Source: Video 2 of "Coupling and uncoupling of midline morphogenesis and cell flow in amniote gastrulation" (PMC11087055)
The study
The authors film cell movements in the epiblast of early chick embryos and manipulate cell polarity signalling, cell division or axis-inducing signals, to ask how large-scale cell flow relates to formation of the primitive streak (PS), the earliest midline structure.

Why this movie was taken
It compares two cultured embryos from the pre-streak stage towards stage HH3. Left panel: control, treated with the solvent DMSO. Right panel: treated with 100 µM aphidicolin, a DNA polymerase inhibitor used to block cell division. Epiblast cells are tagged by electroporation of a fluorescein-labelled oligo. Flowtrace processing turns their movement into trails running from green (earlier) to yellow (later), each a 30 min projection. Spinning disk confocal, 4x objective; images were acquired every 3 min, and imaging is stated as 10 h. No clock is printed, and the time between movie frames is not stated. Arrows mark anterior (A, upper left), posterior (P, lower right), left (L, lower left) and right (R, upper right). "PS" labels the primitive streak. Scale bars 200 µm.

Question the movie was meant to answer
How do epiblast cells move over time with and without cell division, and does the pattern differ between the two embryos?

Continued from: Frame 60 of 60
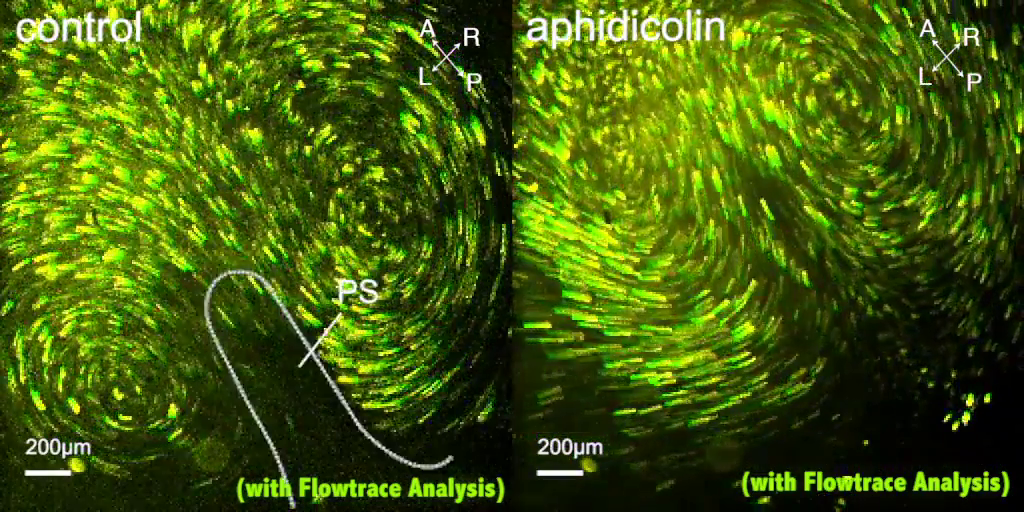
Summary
The epiblast is a cohesive epithelium, so forces acting locally can move cells across the whole sheet. Each trail takes about five frames to turn over; if it spans 30 min, frames are about 6 min apart and the movie covers about 6 h, less than the stated 10 h of imaging, with the first six frames advancing more slowly. Tagged control cells were almost still at first, while treated cells already moved. By frame 16 (about 1.5 h) the control's flanks streamed and its centre was starting to creep anteriorly, whereas the treated sheet mainly converged: cells ran inward from both flanks and the posterior. By frames 26–36 (about 2.5–3.5 h) both sheets carried paired, counter-rotating vortices, with cells sweeping posteriorly along the flanks, turning inward and running anteriorly between two slow cores. The circulation then held to the end, probably driven by actomyosin contraction and intercalation, with neighbours shearing past one another. From frame 58 the authors outline a streak between the control's vortices. None is outlined or evident in the aphidicolin-treated embryo, although its flow continues.

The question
Control and aphidicolin-treated cells reach the same basic pattern: bilateral polonaise vortices with anterior flow along the midline (frames 36, 49 and 60). They reach it differently. The control circulates from the start with little change in tissue area, while the treated sheet first converges, then turns into rotation (frames 21–36). Treated cells are about three times faster early and still about one and a half times faster at the end, and their vortices lie farther anterior in the field. The streak differs: it is marked only in the control. The movie clearly shows that large-scale flow can arise and persist under aphidicolin, apparently without a normal streak. Other work reports that without division polonaise flow is lost after a few hours (PMC12409983), or ends as one right-sided vortex in some embryos (PMC11831138); here both vortices last. The movie only partly answers what division does, because mitosis is not visible, posterior tagging is sparse, streak markers are absent and there is one embryo per condition.

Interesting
1. A patch of central treated tissue loses about 30% of its area between frames 8 and 32 and roughly another 20% by frame 59, while a matching control patch holds steady and then expands slightly. Missing daughter cells, apical contraction or cell loss could explain this, but an undrugged embryo in another movie of the study, given ectopic Vg1, also converges early, so stage could too. Confidence is high for the difference, low for the cause. Test: cell area and division maps in stage-matched replicates, with phospho-histone H3 and caspase staining.

2. Once formed, the control cores stay nearly fixed, at similar axial levels, and the streak tip reaches just beyond the line joining them. The treated right core also holds, but its left core drifts about 0.35 mm anteriorly (frames 36–58). Localised forces or the embryo margin may set core positions, and flow and streak extension may be linked. Confidence is moderate for the geometry, low for the link. Test: track cores and tip across embryos while locally inhibiting myosin.

3. The treated midline clump lagged behind its neighbours, then lost its signal from about frame 49 and was gone by frame 54. It may have been dying or extruded cells, possibly from drug toxicity; ingression or focus loss is possible. Confidence is low. Test: caspase staining and high-resolution depth imaging in both conditions.

